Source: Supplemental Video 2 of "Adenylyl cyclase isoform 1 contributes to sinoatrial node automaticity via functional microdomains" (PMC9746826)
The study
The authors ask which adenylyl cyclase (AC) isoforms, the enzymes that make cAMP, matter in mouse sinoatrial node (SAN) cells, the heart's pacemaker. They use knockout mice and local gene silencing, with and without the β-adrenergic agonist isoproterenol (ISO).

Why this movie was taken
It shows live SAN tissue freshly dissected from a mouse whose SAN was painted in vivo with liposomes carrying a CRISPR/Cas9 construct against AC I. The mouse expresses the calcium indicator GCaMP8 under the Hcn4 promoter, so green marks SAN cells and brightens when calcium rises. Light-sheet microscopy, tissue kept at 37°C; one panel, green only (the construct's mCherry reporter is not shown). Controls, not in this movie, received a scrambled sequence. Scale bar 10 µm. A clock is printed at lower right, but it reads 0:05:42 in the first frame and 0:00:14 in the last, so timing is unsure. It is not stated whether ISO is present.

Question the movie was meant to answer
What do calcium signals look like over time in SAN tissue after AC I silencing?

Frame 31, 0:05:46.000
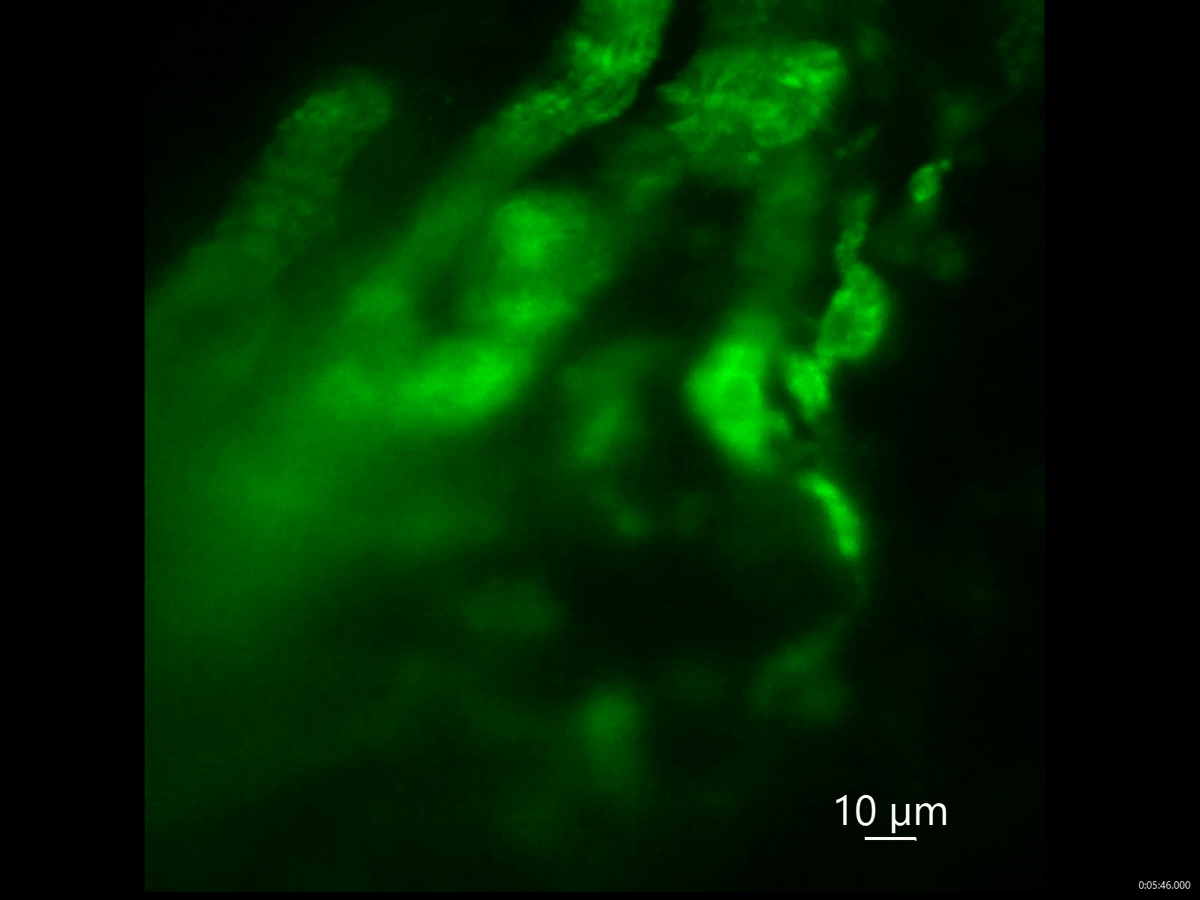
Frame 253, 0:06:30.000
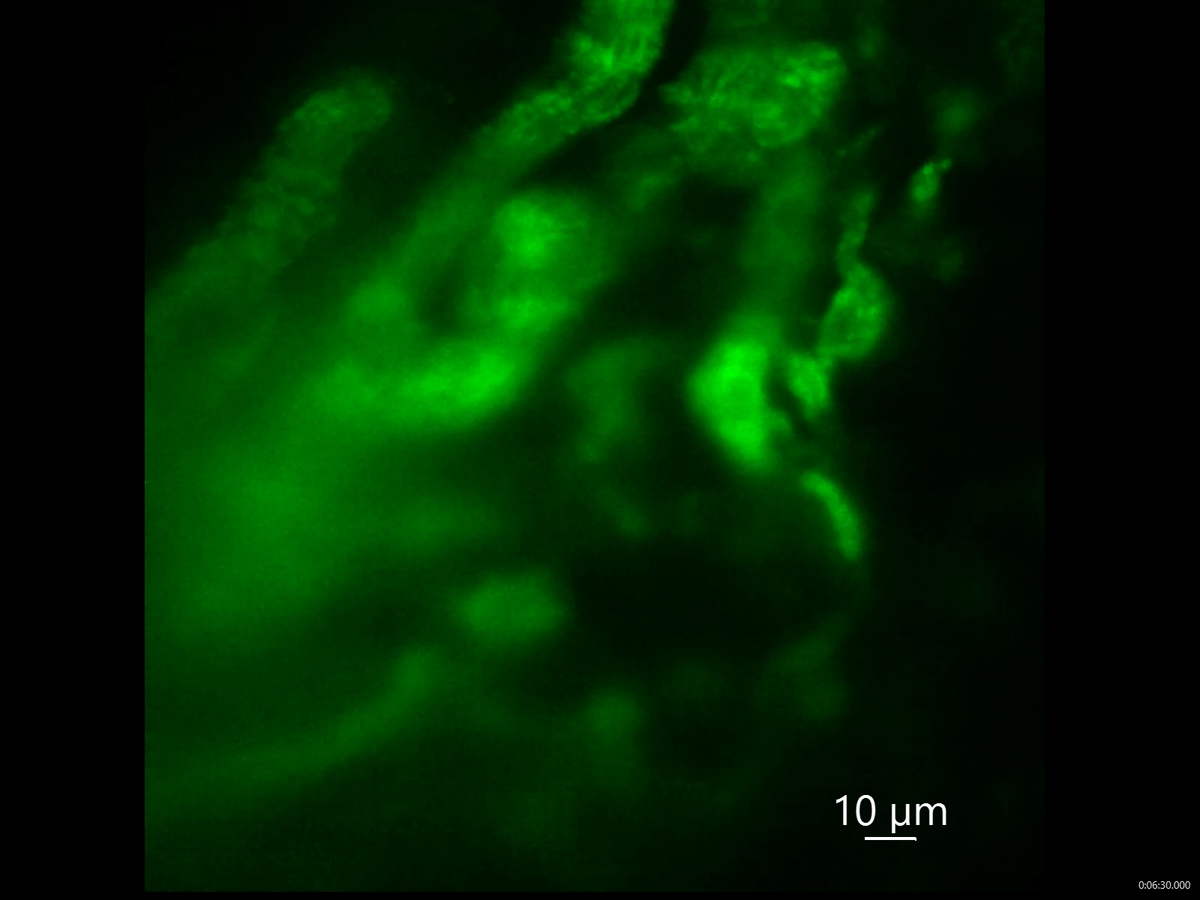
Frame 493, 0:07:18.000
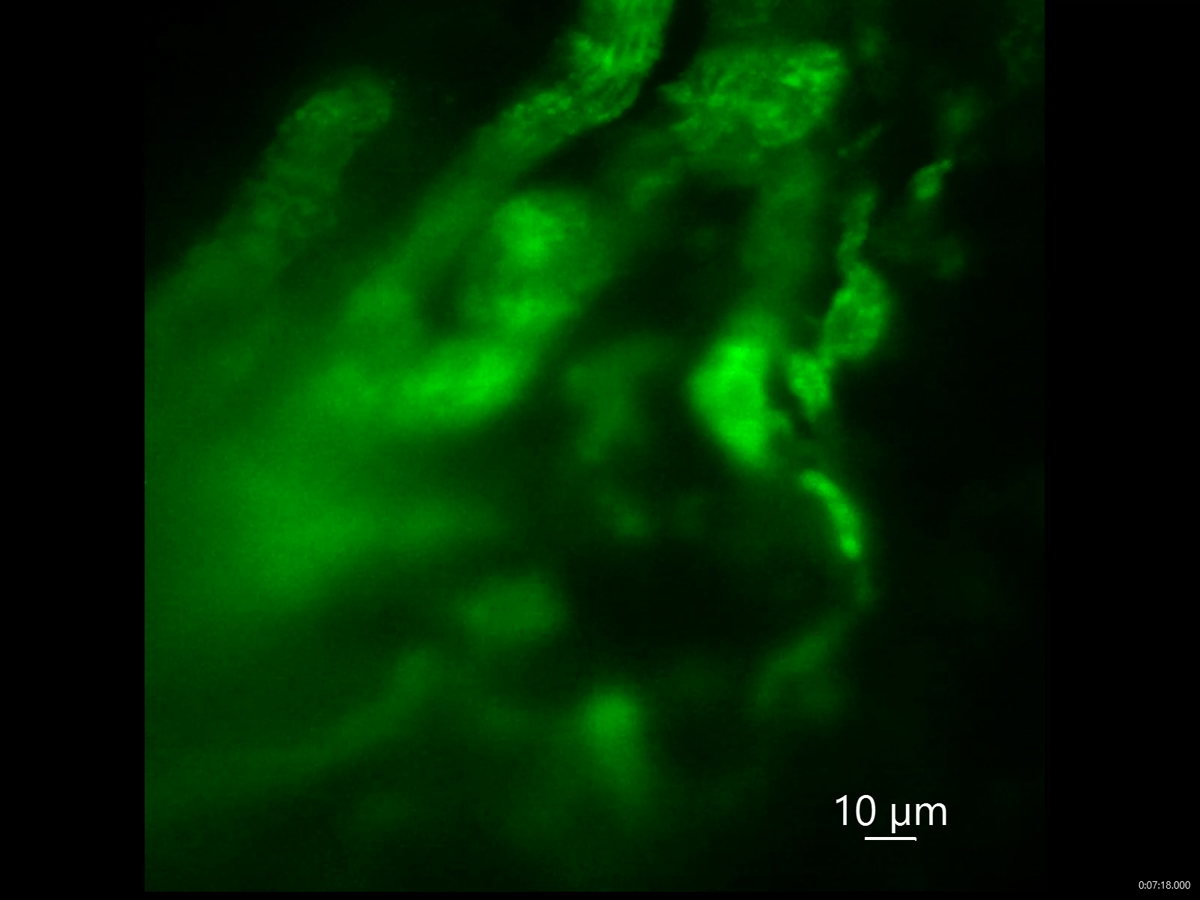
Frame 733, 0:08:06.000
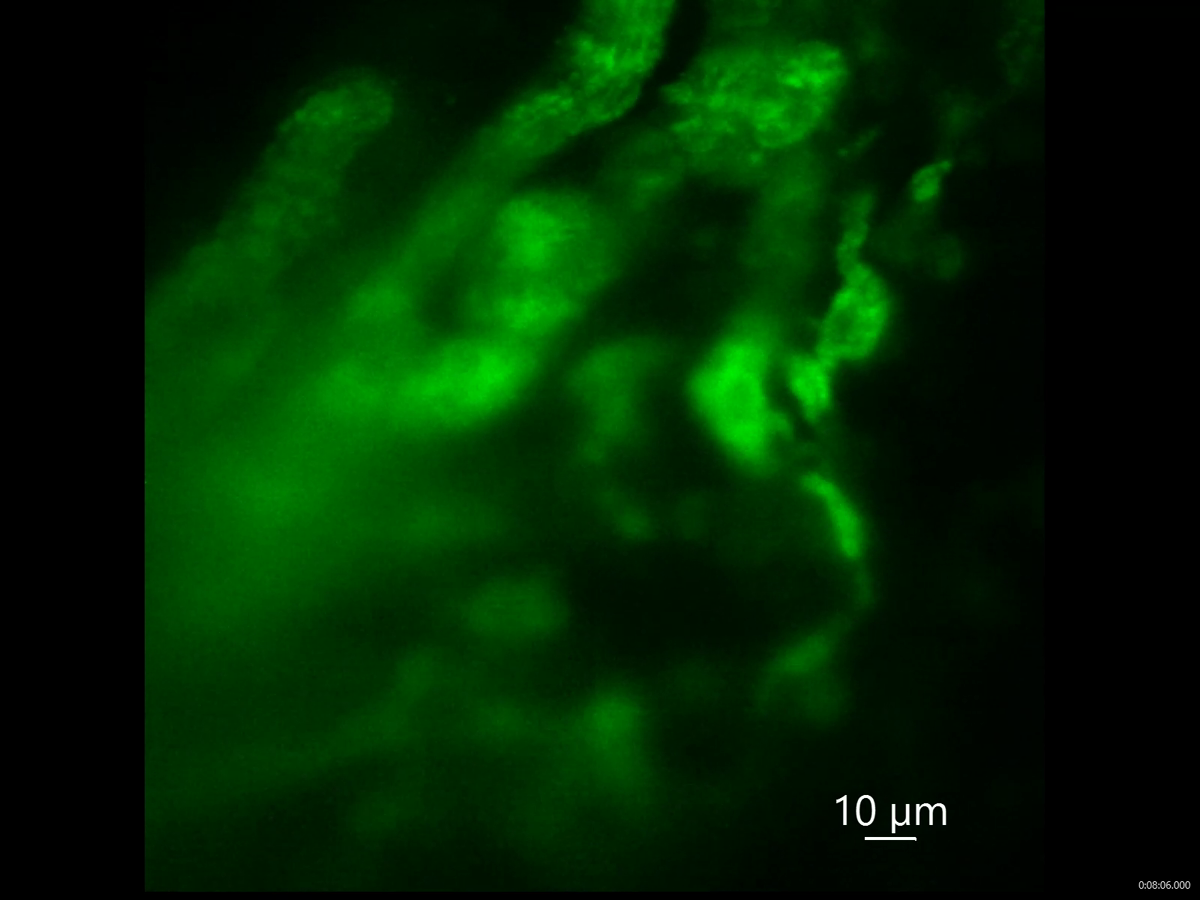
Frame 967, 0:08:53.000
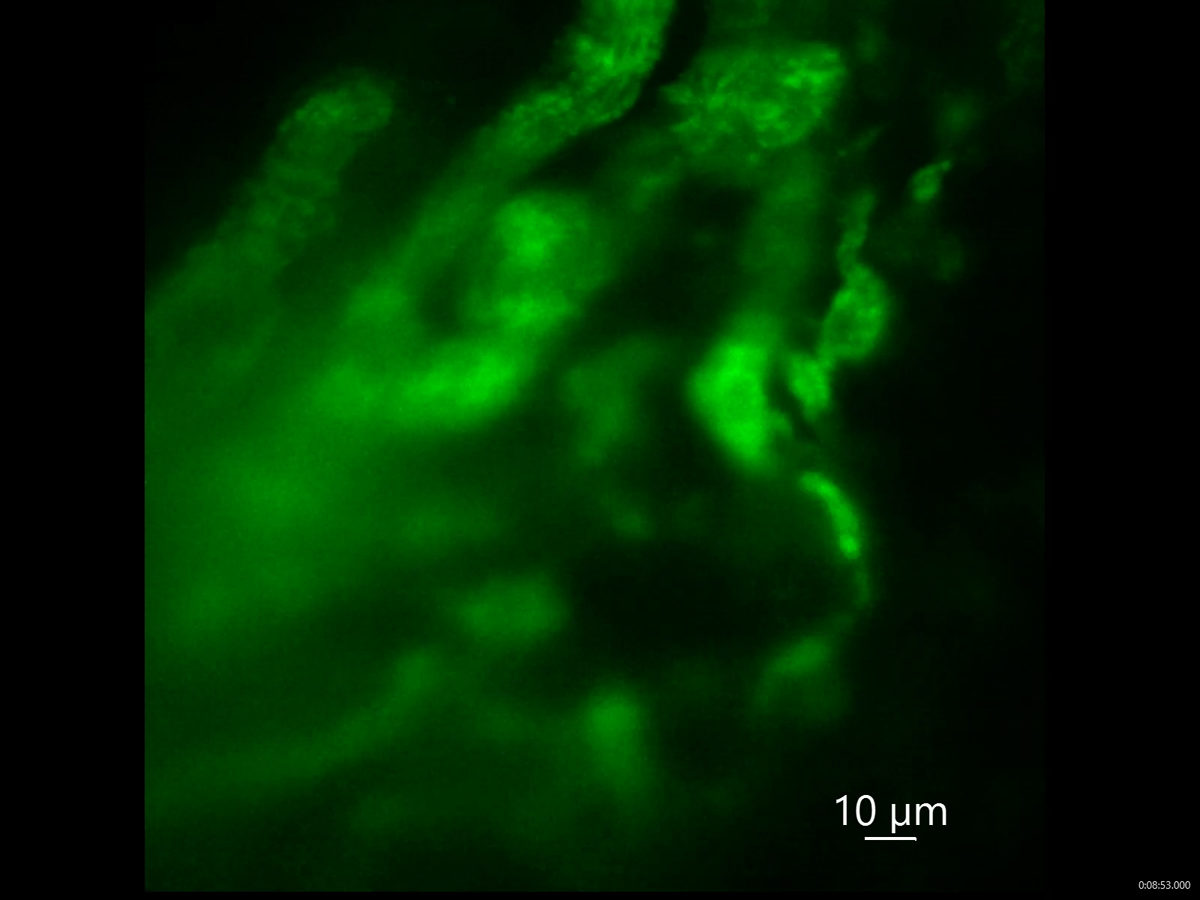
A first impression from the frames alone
A Hcn4-reporter cell produces rare, long, self-propagating calcium plateaus that can start at either end. Seen: three elevations begin near 5:55, 7:21 and 9:02 (86 and 101 images apart). Each front crosses the roughly 28 µm cell in two to three images and saturates for about 12-15 images. It starts at the upper end twice and the lower end once (partial fill at frames 79, 510 and 1019), and the outline stays put. The adjacent small bodies do not follow, and the oval cell keeps its own rhythm. Known: a pacemaker action potential raises calcium almost simultaneously along a cell and recovers quickly. Inference: this is regenerative store release with a sustained phase, in an interstitial, neural or overloaded cell, or in a pacemaker cell without normal electrical triggering. With only three events, the near-regular interval is weakly supported.

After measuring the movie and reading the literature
One pacemaker-region cell fires rare, slow calcium waves
In one piece of mouse heart-pacemaker tissue, one bright cell near the edge lit up strongly only three times in the continuous part of the recording, each time as a calcium wave that entered from one end and lasted about ten times longer than the beats of nearby cells.

What cannot be tested comes first: no drug, voltage, marker, mCherry, control movie or reliable time base is available. The only other movie is a rendering without time. The claim is about 3 events in 1 cell of 1 tissue.

Those events are real. The bright cell near the right-hand edge brightens strongly at frames 76, 508 and 1012, and each time the brightening travels. It enters from the top in two events and starts at the bottom in one, crossing in two to four images. The outline stays put, and neighbouring bodies are no brighter during the events than outside them. Pixels that never saturate stay above half height for about 11-13 images, against one to two for beating neighbours.

Three corrections matter. First, an out-of-focus extension lights in the first image of the top-entering events and last in the other, so the wave may come from outside the plane or from a coupled cell. Second, the clock advances once per image. Read as seconds, it would make neighbours beat only 10-17 times a minute, far below the paper's rates. I infer roughly 0.08-0.28 s per image, giving a front of 30-150 µm/s and events of 1-4 s. This overlaps ordinary cardiac waves (about 118 µm/s in injured myocytes), but rests on an assumed beat rate and ignores aliasing. Third, the cell is not perfectly silent between events: a weak ripple of about 4.4 images appears, mostly at its top, and matches background tissue. I take it for motion; a small beat signal is possible. The flash at frame 1303 is a seam.

The likeliest account, at about 55%, is a calcium-loaded SAN myocyte, dormant or hurt by dissection, releasing stored calcium as occasional waves. The first reader's 'regenerative store release' fits the moving front but is untested, as is cell type. A non-muscle reporter cell is the main rival. The long sustained phase counts against a simple myocyte wave. Nothing links the events to AC I.

The paper shows this field as stills in Figure 3E and short transients in 3F, without showing or mentioning these waves. A preprint describes low-frequency waves along single cells in intact mouse SAN, and injured heart cells show confined waves with prolonged decay. What may be new is the long duration and the change of direction in one cell; the preprint's videos and Bychkov 2020 were not available to check. It is a clear example of a known kind.

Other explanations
Mutually exclusive shares; remaining ~7% unresolved.
1. Non-myocyte Hcn4-reporter cell (interstitial, glial, neural) with store or IP3 waves, ~20%. For: compact, smooth, no visible striations, long plateau, rare events. Against: no markers; reporter expression in such cells was not checked.
2. Voltage-triggered long plateau, ~10%. For: sustained phase; extension and top light in one image in 2 of 3 events. Against: filling takes 3-4 images and reverses direction in 1 of 3; voltage was not recorded.
3. Light-induced rise, ~5%. For: whole field bright at clock zero, possibly first illumination. Against: large response in one cell only, after long quiet intervals.
4. Focus drift, passing object, display scaling or saturation, ~3%. Against: fixed outline, neighbours unchanged in and out of events, sustained unsaturated pixels, opposite fronts.
Separate question, compatible with the favoured reading or 1: the extension may be a coupled second cell, not part of this one (~25%); the boundary is not resolved.
Drive by the adjacent strand: the strand is bright at or within one image of the front's contact with the lower end in 3 of 3, but it is bright 40% of the time, so chance explains this.
AC I loss as cause: cannot be assessed with 1 cell, 1 tissue, no control.

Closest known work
Nearest, PMC13174630 (opened, passages; preprint): intact mouse SAN with Fluo-4; 'intracellular cell-width Ca waves propagating along cell length generated rhythmic, low-frequency local signals', with non-firing cells cited. Same: intact node, slow wave along one cell apart from the beat. Left as new: the 11-13-image sustained phase and entry from either end in one cell, in an Hcn4-GCaMP8 tissue treated against AC I. The passages read give no duration or direction change; its videos were not seen, so these may already be there.
PMC9842683 (opened): injured rat ventricular myocytes; waves uni- or bidirectional at 117.8 µm/s, not entering neighbours, later slower and with prolonged decay. Differs: saponin, ventricle, 131 falling to 23 waves per min.
PMC3836769 (opened): NCX1-knockout SAN; no comparable plateau in the passages read.
PMC9780451 (opened): model paper citing non-firing cells in intact SAN.
PMC9665107 (Bychkov 2020): tried, not in the open collection, so a close precedent may be unread.
PMC5343932 (not opened): review of Ca2+ oscillations in interstitial cells. PMC8555989 (not opened): reporter mouse.

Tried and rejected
Fourth event at frame 1303: rejected as a clock seam with whole-field brightening.
Plateau as pure display saturation: rejected with never-saturated pixels.
Extension as glare: rejected, dark in E2 while the body is saturated.
'No beat signal at all' in the cell: my own earlier reading, narrowed after a check found a weak 4.4-image ripple shared with background tissue.
'Only place with long rises': narrowed; five small chain regions also pass a low threshold.
Strand as trigger: 3 of 3 but expected by chance.
Regular interval: two intervals only, no rhythm claimed.
Motion period by registration: inconsistent (2.1 images), not used.
Playback rate as time base: file frame rate not available.
Searches for SAN interstitial, glial and injury waves: no closer match.

